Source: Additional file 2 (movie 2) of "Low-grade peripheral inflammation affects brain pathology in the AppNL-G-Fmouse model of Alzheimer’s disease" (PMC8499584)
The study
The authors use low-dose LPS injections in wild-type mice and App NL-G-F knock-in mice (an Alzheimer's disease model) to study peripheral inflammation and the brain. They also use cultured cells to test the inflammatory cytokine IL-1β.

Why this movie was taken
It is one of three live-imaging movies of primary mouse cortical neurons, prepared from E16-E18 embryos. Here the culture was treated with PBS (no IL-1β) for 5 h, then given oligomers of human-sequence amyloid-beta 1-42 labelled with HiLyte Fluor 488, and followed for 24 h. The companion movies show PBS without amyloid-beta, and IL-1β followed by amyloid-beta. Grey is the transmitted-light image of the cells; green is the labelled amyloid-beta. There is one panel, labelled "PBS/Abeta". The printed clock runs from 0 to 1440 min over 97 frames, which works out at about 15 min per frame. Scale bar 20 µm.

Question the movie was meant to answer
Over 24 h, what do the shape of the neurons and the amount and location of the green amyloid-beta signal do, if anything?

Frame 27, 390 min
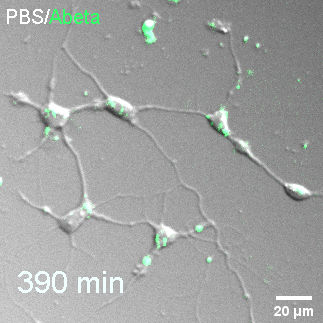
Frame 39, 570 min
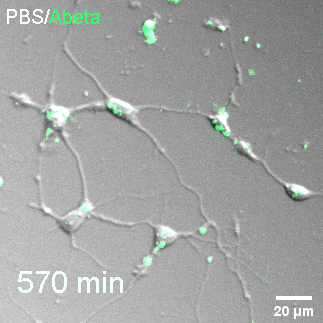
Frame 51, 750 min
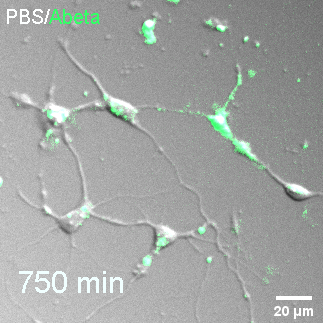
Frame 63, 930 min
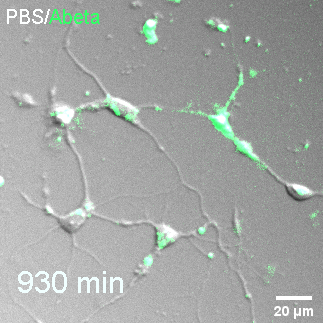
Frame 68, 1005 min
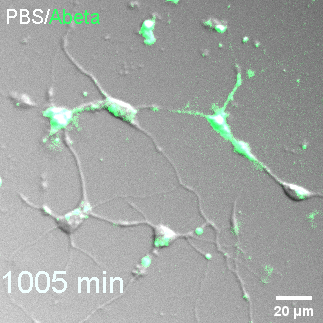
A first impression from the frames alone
Soma condensation comes before whole-cell amyloid-beta labelling, with very different delays. Frames: the triangular soma narrows abruptly at 510-525 min and is covered by label by about 600 min. The upper-left soma condenses at 525-555 min but floods only at 960-975 min. The order is the same in both, while the delay differs about fivefold. Known: apoptotic cells can later lose plasma-membrane integrity. Inference: flooding reports late membrane failure that exposes internal binding sites, so much of the whole-cell 'uptake' signal would be a result of dying rather than its cause. Lysosomal rupture or autofluorescence of dying cells remains possible.

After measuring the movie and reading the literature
Collapsed neurons flood with amyloid-beta, hours late
In two movies of mouse neurons given fluorescent amyloid-beta, all four cell bodies that suddenly turned green had collapsed 1 to 15 hours earlier, which fits peptide leaking into dying cells, although one neuron slowly became green all over without collapsing.

What is missing comes first: nothing in these files reports the membrane, so membrane failure is an inference. What can be seen is an order of events. Of nine neuron bodies in the two amyloid movies, six collapse. Four of those six later flood abruptly with label, two have not flooded when recording ends, and none of the three uncollapsed bodies floods abruptly.

The first reader's two cells are confirmed. The triangular neuron carries bright moving dots, narrows at 525 min, and label spreads from about 600 min. Its own step is weak because label was already rising; the swelling beside it shows the jump more cleanly. The upper-left neuron collapses at 540-555 min, waits about 7 h, then goes from 6.7% to 22.8% coverage in one frame. In the IL-1b movie two cells wait about 375 and 900 min. An unbiased search ranks the upper-left flood and the IL-1b left flood highest in their movies, with weaker hits elsewhere that were not all inspected.

In all six collapsed cells the label pattern becomes stiller before any flood, although uncollapsed cells drift the same way more slowly. Fading of label before the flood is clear in only one cell. A change of shape in the flooding frame is clear in two of four.

One cell limits the wider claim. The neuron between the two named cells turns green over most of its body gradually while keeping its shape. Whole-cell label therefore does not require collapse; only the abrupt flood was tied to it here. Dots also precede collapse in all four flooded cells, so early uptake may still have caused the dying.

Delayed loss of membrane integrity, with peptide entering and sticking inside, is the best reading of the four floods, at about 65%. Release or de-quenching of peptide already inside is the strongest rival, because the two IL-1b cells gain less than twofold over their earlier peak. Autofluorescence is less likely: main-movie debris starts dark and greens slowly, but no unlabelled control exists.

The paper passages and Figs 8 and 9 do not describe this order; one supplementary schematic could not be opened. Delayed permeability after apoptosis is known, and dead cells are routinely excluded when labelled Abeta is measured. This is a small new example, useful as a caution for whole-field measurements. Adding an impermeant dye and labelled scrambled peptide would decide it: entry of both in the flooding frame would support leakage from outside.

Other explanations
1. Lysosome rupture spreading or de-quenching Abeta already inside: about 15% as sole cause. For: fading before the flood in upper-left; the rise over the earlier peak is only about 1.5-1.8x in the two IL-1b cells, which de-quenching could give. Against: upper-left ends at over 3x its earlier peak and goes on rising for hours.
2. Apoptotic lipid exposure or other surface binding: about 8% for the abrupt floods. Against: should act near collapse, not 6-15 h later. It, or continued uptake, is a good account of the slow labelling of the uncollapsed neuron.
3. Return to the focal plane: about 7%. For: upper-left shifts in its flooding frame. Against: label persists and grows; no such shift in IL-1b left.
4. Autofluorescence of dead cells: about 4%. Against: main-movie debris present at frame 1 starts dark (0.01) and greens gradually. For: IL-1b debris already reads about 0.55 at frame 1 (plot), and no unlabelled control exists.
5. Exposure or display change: about 1%.

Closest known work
Nearest: PMC8720079 (opened). In L929 cells undergoing secondary necrosis, GSDME affects the delay before dye and dextran entry, without changing PS exposure. Same: delayed permeability after apoptosis. Differs: no neurons, no Abeta.
PMC10657445 (opened): uncleared apoptotic cells lose membrane integrity over time; NINJ1 acts after metabolic death. Differs in the same ways.
PMC1871596 (opened): labelled Abeta on PC12 cells, live and dead separated by 7-AAD. Same: dead cells treated as a confounder. Differs: no time course of single dying cells in the passages read.
PMC7288967 (opened): amylin lets antibodies into neurons within 1 min. Differs: immediate.
PMC9174056 (abstract only): Abeta vacuoles fill compromised but intact neurons in mice; inside-first.
Left as new: single-neuron timing of labelled Abeta flooding after collapse, in 4 cells.

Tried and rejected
Green coverage as intensity: G saturates and white DIC hides label. Bright-DIC area as soma size: no common sign. Overlap of label masks as motion: confounded by flooding in the triangular cell, replaced by correlation in pre-flood windows. My box for the middle neuron covered only part of its body, so the numbers understate its gradual labelling; found by eye. IL-1b lower-right image changes at frames 39-42 are not its collapse; cause unresolved. Two-movie claim that no cell labels without collapse: rejected. PBS/PBS as an autofluorescence control: no green. Ten searches found no paper describing this sequence.

